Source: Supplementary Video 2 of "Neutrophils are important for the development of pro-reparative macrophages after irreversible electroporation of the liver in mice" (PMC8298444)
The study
The authors apply IRE (short, high electric field pulses that kill cells without heat) to the liver of living, anaesthetised mice, image the treated tissue, and test what neutrophils do in the response and later repair.

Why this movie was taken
It is one of a series filmed at baseline and at several times after IRE; this one is 30 minutes after. The left liver lobe of a LysM-eGFP mouse was clamped between plate electrodes (1500 V/cm, eight 100 µs pulses). Green: eGFP, used to identify neutrophils. Red: intravenous anti-PECAM-1-PE, labelling endothelium of the microvasculature. SYTOX Blue (dead cells) was also injected in these experiments, but the legend of this movie does not list a blue channel. Thin lines appear to be cell tracks, coloured by time (violet/blue early to red late, colour bar lower right). Single panel, 25x laser scanning intravital microscopy, 920 nm excitation. Scale bar 50 µm; printed clock runs from 0 to about 14 min 45 s, apparently one image every 5 to 6 s.

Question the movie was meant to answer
How do neutrophils move in the treated liver tissue at this time, and where are they relative to the labelled microvasculature?

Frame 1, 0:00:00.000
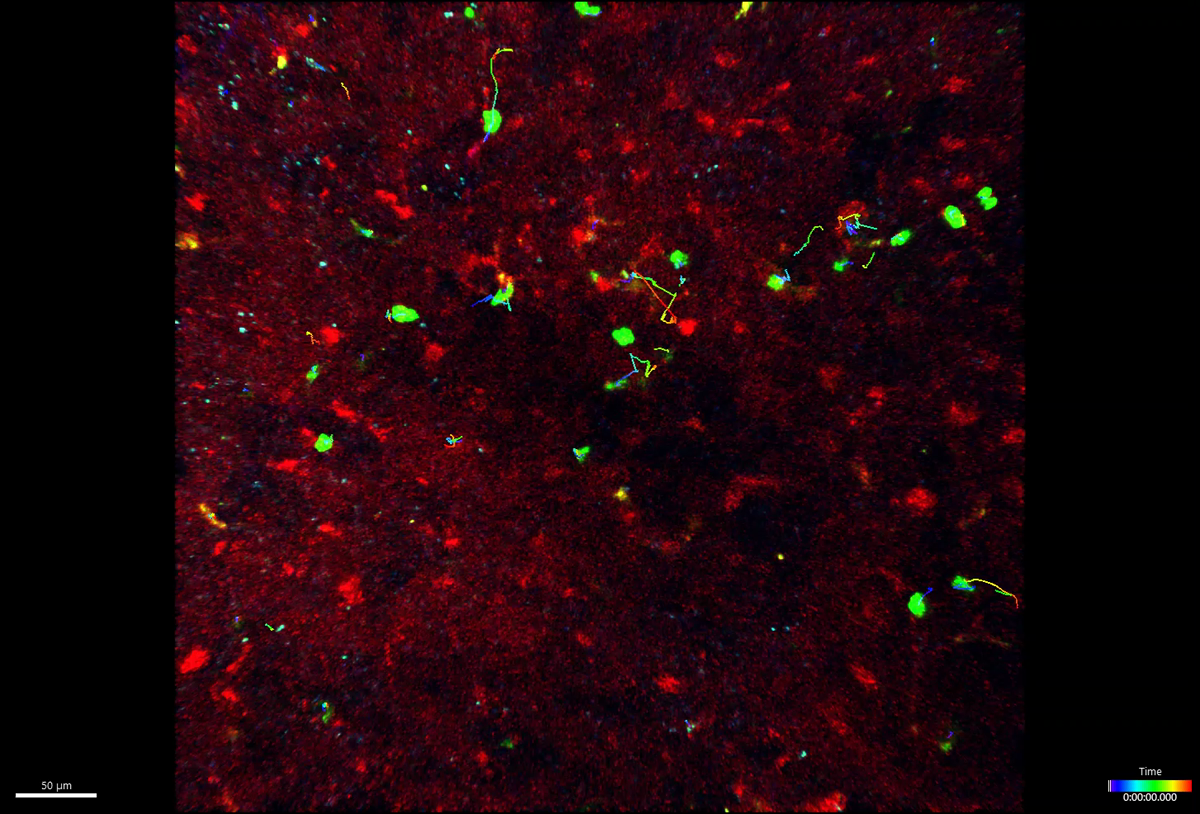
In liver, blood percolates between plates of hepatocytes through sinusoids, narrow channels lined by thin, fenestrated endothelium. Neutrophils normally pass through or briefly crawl along these channels. IRE permeabilises cell membranes and kills cells without heat. Dying hepatocytes can release signals such as ATP and mitochondrial formyl peptides that draw neutrophils in, as in other liver injuries [PMC9323912]. The movie asks how neutrophils move at this early stage, and whether they still follow the vessels.

Thirty minutes after the pulses, the tissue holds roughly twenty clear eGFP-positive cells, scattered singly and mostly in the upper half, with no dense swarm. Some are rounded and others elongated or irregular, suggesting mixed motility. Dimmer cells may lie deeper or be monocytes, which also express LysM-eGFP. Anti-PECAM-1 marks isolated patches over a diffuse haze rather than a continuous sinusoidal network. The series' untreated baseline movie shows similarly isolated patches, so the patchiness is not in itself a sign of vascular injury; a thin optical section and weak sinusoidal PECAM-1 labelling probably explain much of it. A companion movie with Evans Blue is described as showing vessels still open and perfused at 30 minutes. Several neutrophils touch labelled patches; many do not, so their position inside or outside vessels is unresolved. No nucleus-sized SYTOX signal stands out, so hepatocyte death cannot be read from this view.

The tracks are already drawn at time zero, so they preview later movement: most are short or tangled, and a few extend tens of micrometres, hinting at local probing by most cells and sustained crawling by few.

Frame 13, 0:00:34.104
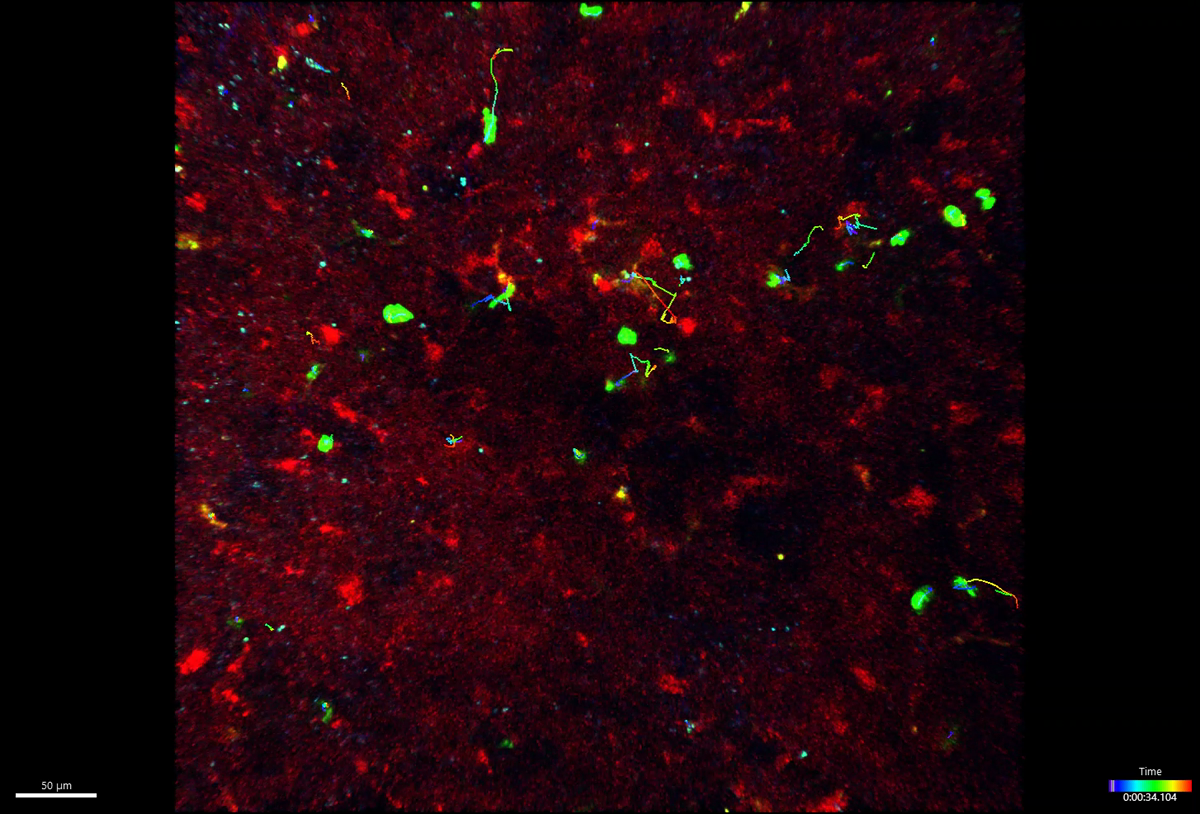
The neutrophils are alive and remodelling their shape, but over these 34 seconds they mostly work in place. The clearest case is the cell near the top: it goes from a compact, rounded body to a narrow one roughly 20 µm long, while its centre shifts only a few micrometres. Its long axis matches its later track, so it is probably polarising, with actin pushing the front while myosin has yet to pull in the rear. Squeezing into a narrow channel such as a sinusoid would look similar, but no continuous PECAM-1 outline surrounds it.

A neutrophil at lower right bends into a crescent and advances about 4 µm, roughly 6–7 µm/min, a plausible crawling speed. Most other bright cells stay within a few micrometres of where they were. The PECAM-1 patches hold position, so these changes are not tissue drift. No new neutrophil clearly settles here, although cells carried quickly by blood could pass between images.

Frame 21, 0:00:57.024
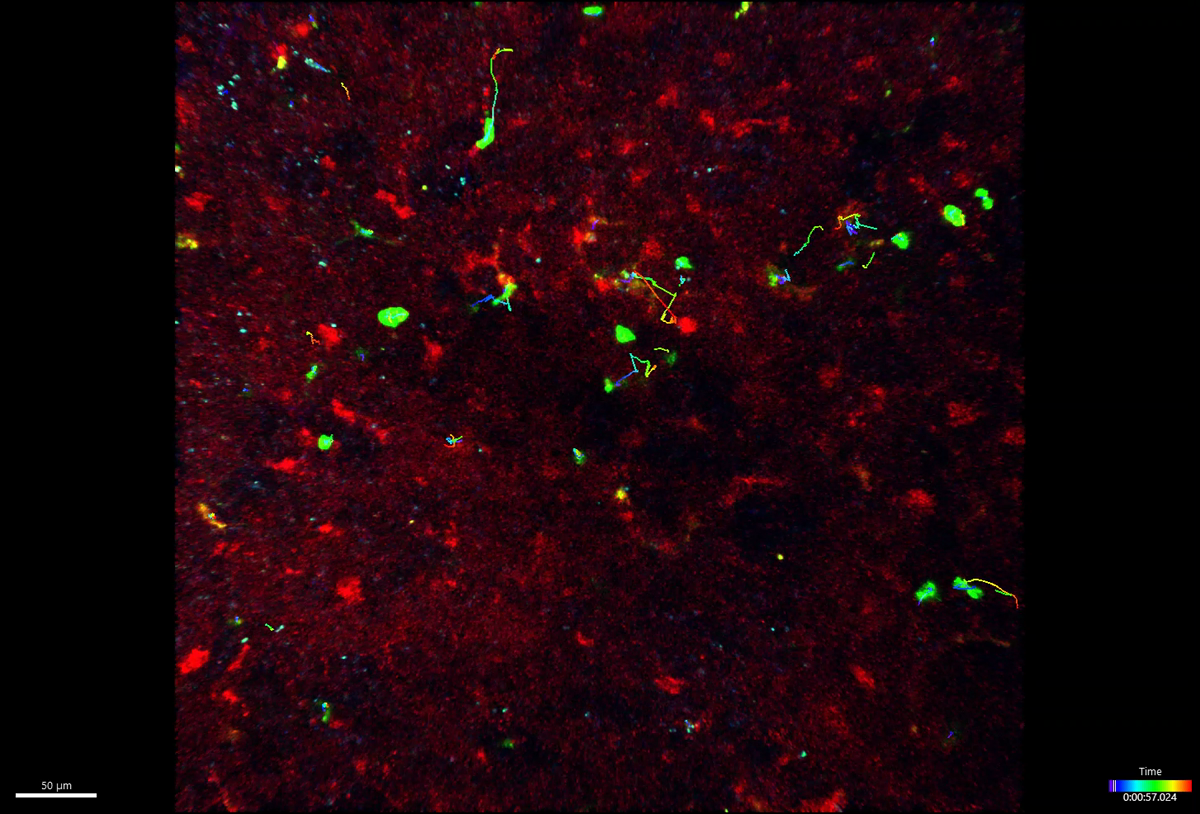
The neutrophil near the top has gone from stretching to crawling. Its whole body shifts about 5 µm in 23 seconds (roughly 14 µm/min) while staying a little over 20 µm long, so the rear is now following the front. This looks like one actin-driven push coupled to myosin contraction. Its broader lower end, probably the leading edge, turns toward a small PECAM-1 patch, so it may be following a vessel wall, though contact in projection cannot show this. It is moving down the end of its own track that is coded as early; the long, late part lies the other way, so the cell must reverse at some point.

At lower right, the crescent-shaped neutrophil becomes compact and lobed and moves about 5 µm toward its neighbour. The neighbour extends the other way, so this pair is not simply converging. Most other bright cells change outline with little displacement, and no swarm forms. One cell right of centre dims, probably by leaving the imaged depth.

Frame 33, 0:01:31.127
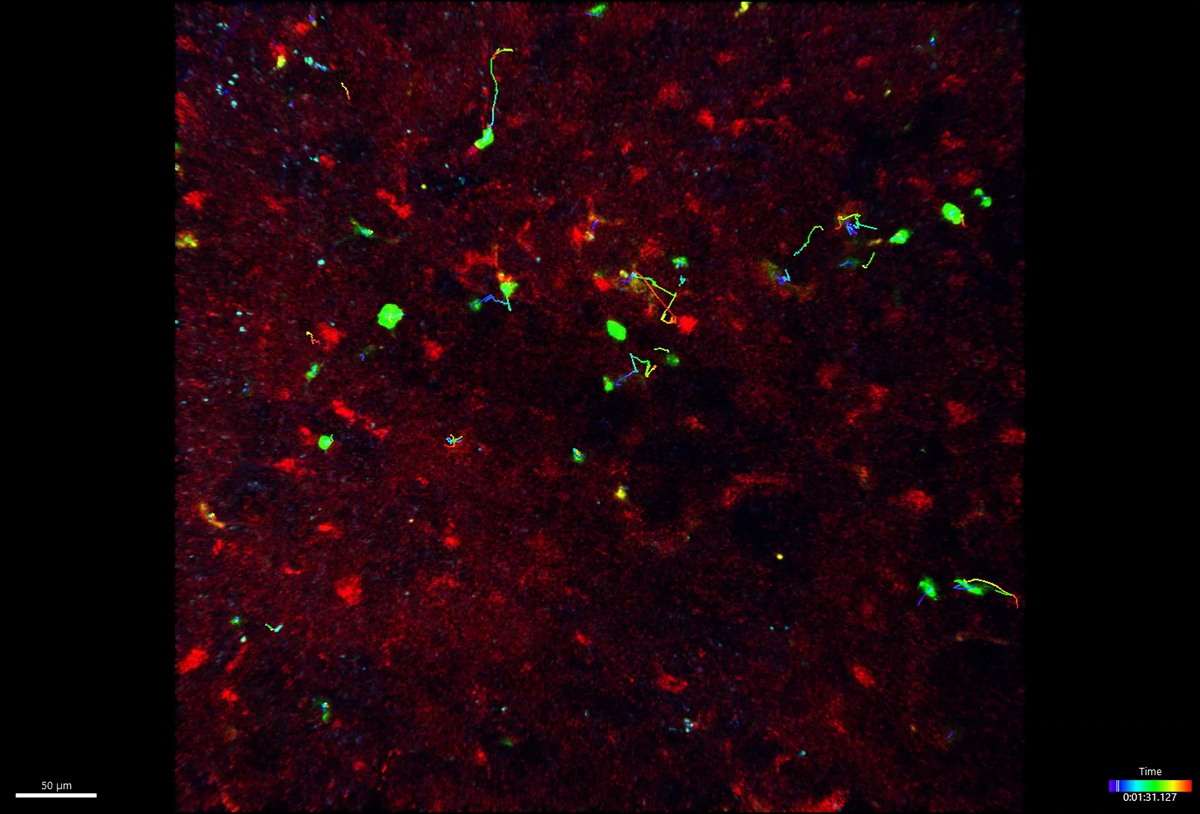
The neutrophils are mostly alternating between short advances and pauses, with neighbours out of step. The cell near the top stalls: its lower end stays beside the small PECAM-1 patch while its rear is drawn in, shortening the body from about 20 to 15 µm. Myosin-driven rear retraction without new actin protrusion at the front would do this. Since its later track runs back the other way, this may be the pause before it repolarises, but no new front is visible yet.

The neutrophil near the centre starts crawling, lengthening into an oval and shifting about 6 µm (roughly 10 µm/min), with no labelled vessel outline around it. The large cell to its left remodels from a broad, lobed body to a rounder one almost in place, so it is active but not migrating. Another neutrophil draws in its lower extension and compacts against a PECAM-1 patch, perhaps adhering to the endothelium, though projection could create this contact. No shared direction or cluster emerges.

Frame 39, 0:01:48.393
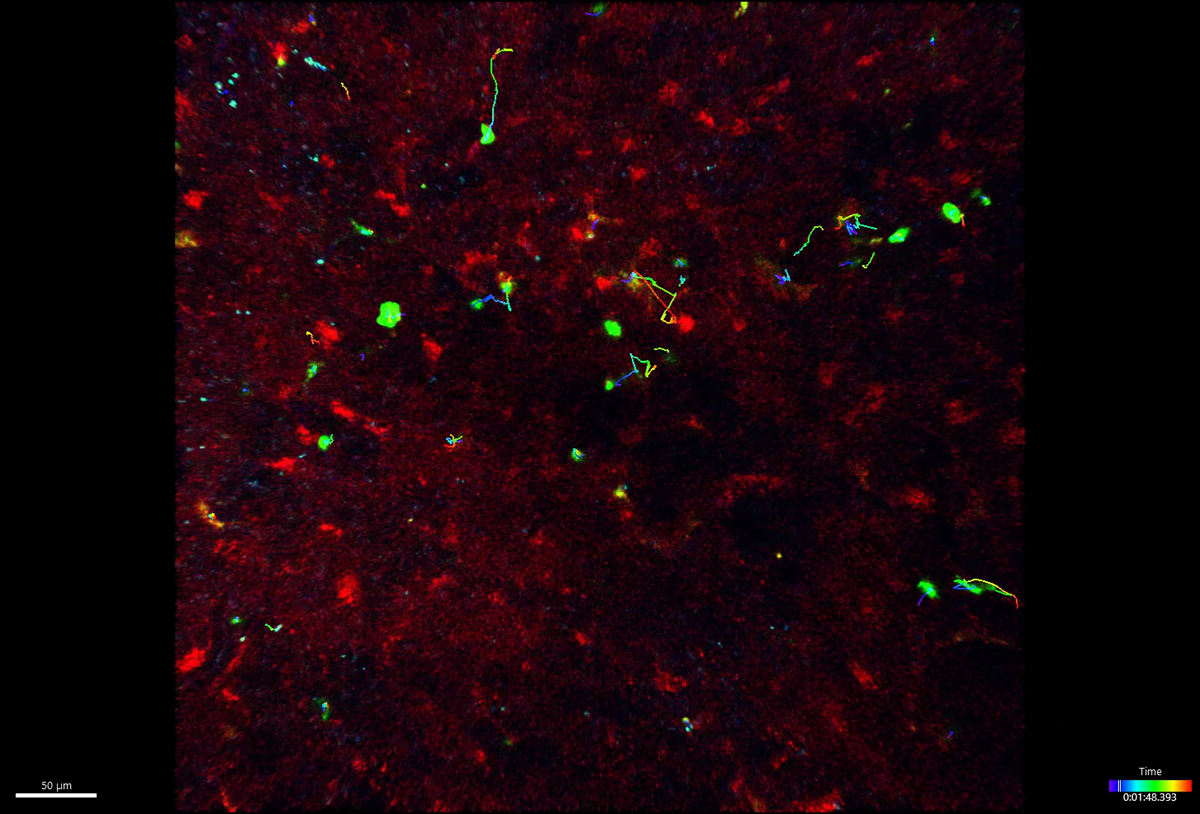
The neutrophil near the top now reverses, as its track led us to expect. Its lower end pulls in and its body shifts 2-3 µm back along the future path in 17 seconds (roughly 8-9 µm/min), while the upper end becomes broader and notched. The former rear has probably become the new front, with actin assembly switching ends and myosin contracting the old front. A confining channel or a changed attractant balance could favour this turn, but neither is visible here.

The neutrophil near the centre does not sustain its advance: it shortens from an oval to a compact, lobed body and shifts only 2-3 µm. The large cell to its left keeps reshaping its edge in place, so shape change remains largely uncoupled from travel. Several faint cells dim, but PECAM-1 patches weaken too and the labelled pattern starts to change, so a change in imaged depth is likelier than cells leaving. No neutrophils gather around a common target.

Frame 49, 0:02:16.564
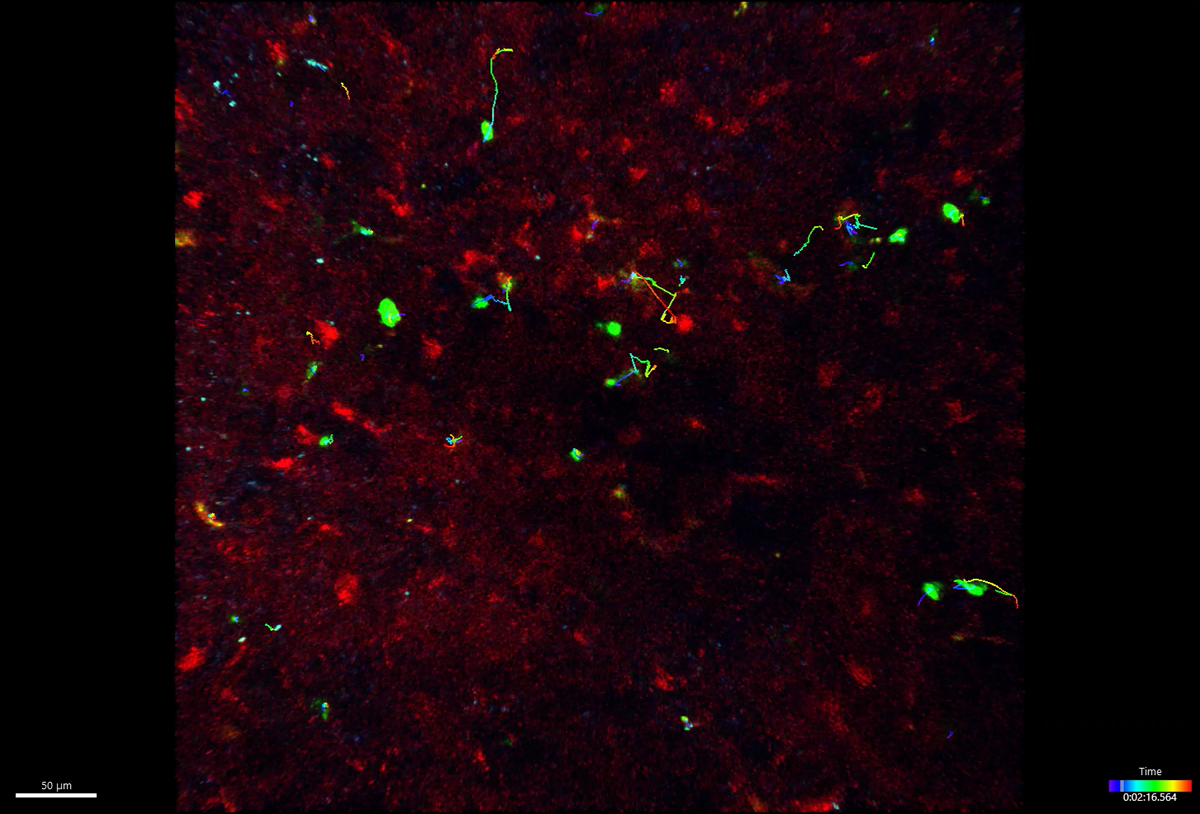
The neutrophils remain in slow, start-and-stop movement, and the turned cell near the top keeps its new direction but has not accelerated. It advances only about 3 µm along its later path in 28 seconds (roughly 6 µm/min, no faster than during the turn) while narrowing into a smoother oval. Its notched front has probably resolved into one dominant actin-rich protrusion, the step needed before sustained crawling.

The left cell of the lower-right pair moves about 3 µm toward its neighbour, which shortens and thickens by drawing in its far end. With the second cell not clearly approaching, chance proximity explains the narrowing gap as well as attraction does. The large cell left of centre narrows into an ovoid late in the interval, still without travelling. The neutrophil against the PECAM-1 patch shrinks and dims while a few other cells brighten, which fits small depth shifts better than detachment or death. No recruitment focus appears.

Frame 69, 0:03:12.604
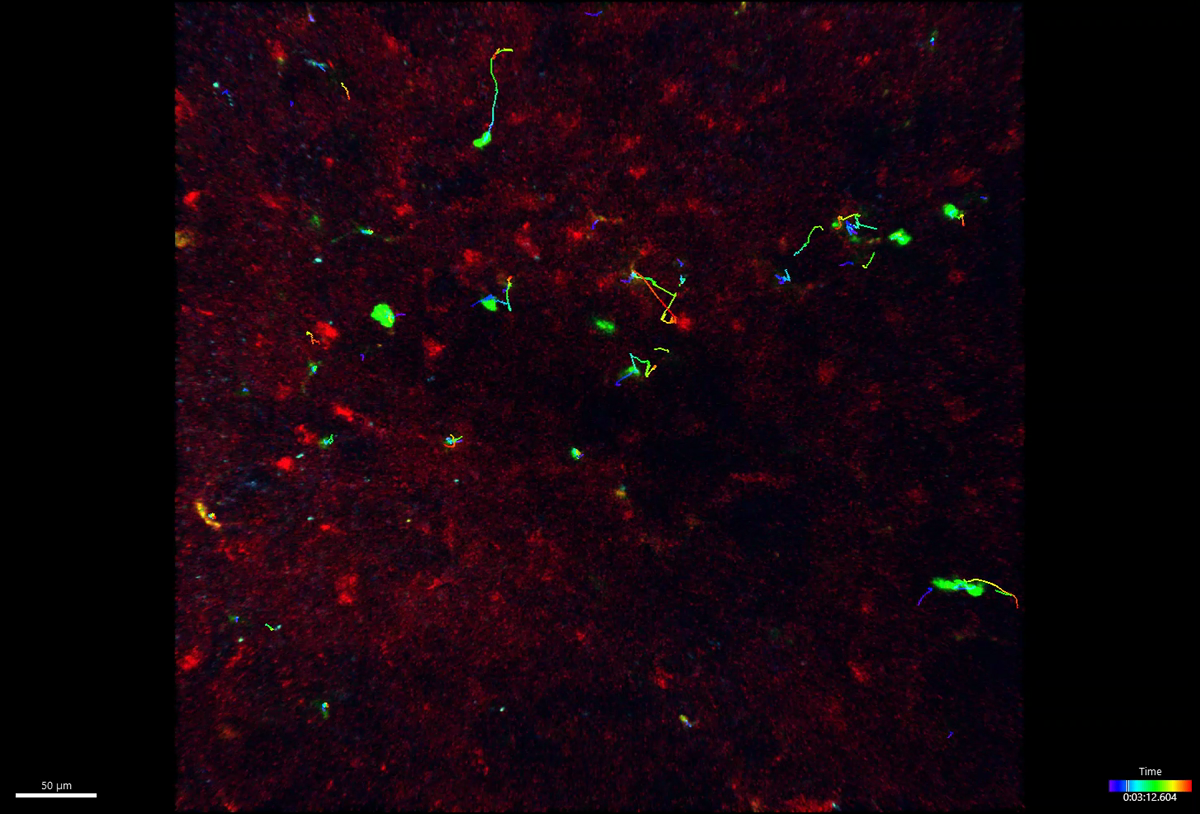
The neutrophil near the top abandons its turn. Its lower end regrows toward the small PECAM-1 patch, the body bends, and the cell shifts about 7 µm away from its later path. My earlier reading of an established new front was premature; actin-rich fronts at the two ends are probably still competing, a local search that could follow weak or conflicting cues.

At lower right, the left neutrophil stretches and advances roughly 8 µm until it appears to touch its nearly stationary neighbour. This one-sided approach makes attraction or a shared route more plausible, but one encounter is not swarming, and the contact could be overlap in depth.

Below the central cell, another neutrophil moves its bright body about 13 µm from one end of its faint extended outline to the other, fading midway, as if crawling obliquely through the imaged depth. Between the large and central cells, a compact neutrophil advances about 6 µm. The central cell flattens and dims, and the large cell rounds up with little travel, so motility remains uneven, with no common direction. PECAM-1 patches keep fading while others appear, so the imaged plane is still shifting and dimming alone does not show that cells have left.

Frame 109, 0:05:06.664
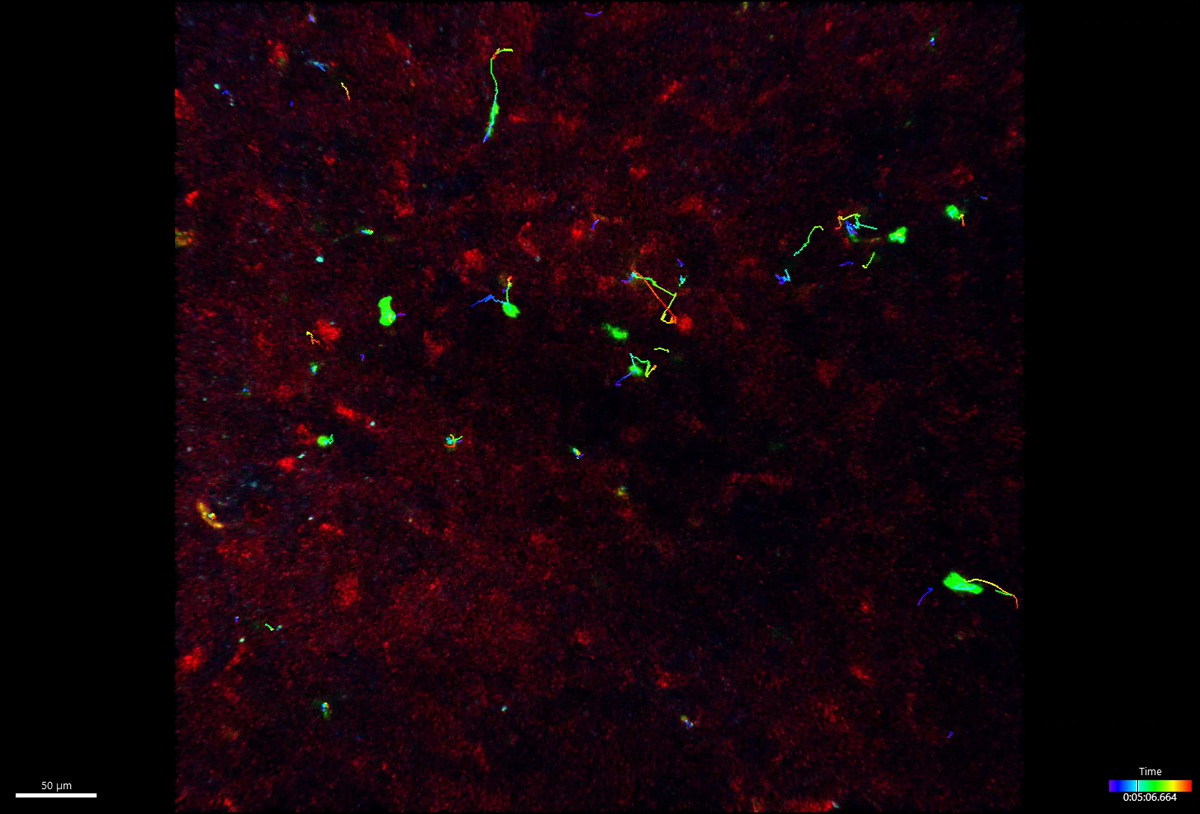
Two neutrophils now sustain their crawling. The cell near the top repolarises again and finally commits to its later path. It starts slowly, covers most of its roughly 15 µm within the first minute, then draws out into a narrow body about 25 µm long. One actin-rich front has probably won the competition, with the rear trailing. A tight channel could also stretch it, but no continuous PECAM-1 outline follows the route.

Between the large and central cells, the compact neutrophil moves about 14 µm at a steady 7 µm/min, heading a different way. The central cell turns round: it fades at the end of its earlier path, then travels back about 10 µm as it brightens. It has probably repolarised while passing through a shallower or deeper plane. The large cell still only reshapes, from round to two-lobed.

At lower right, the left neutrophil draws up against its neighbour until their outlines merge and stay merged. This persistence favours real contact over brief passing, though stacking in depth remains possible. No other cells join, so this is not a swarm.

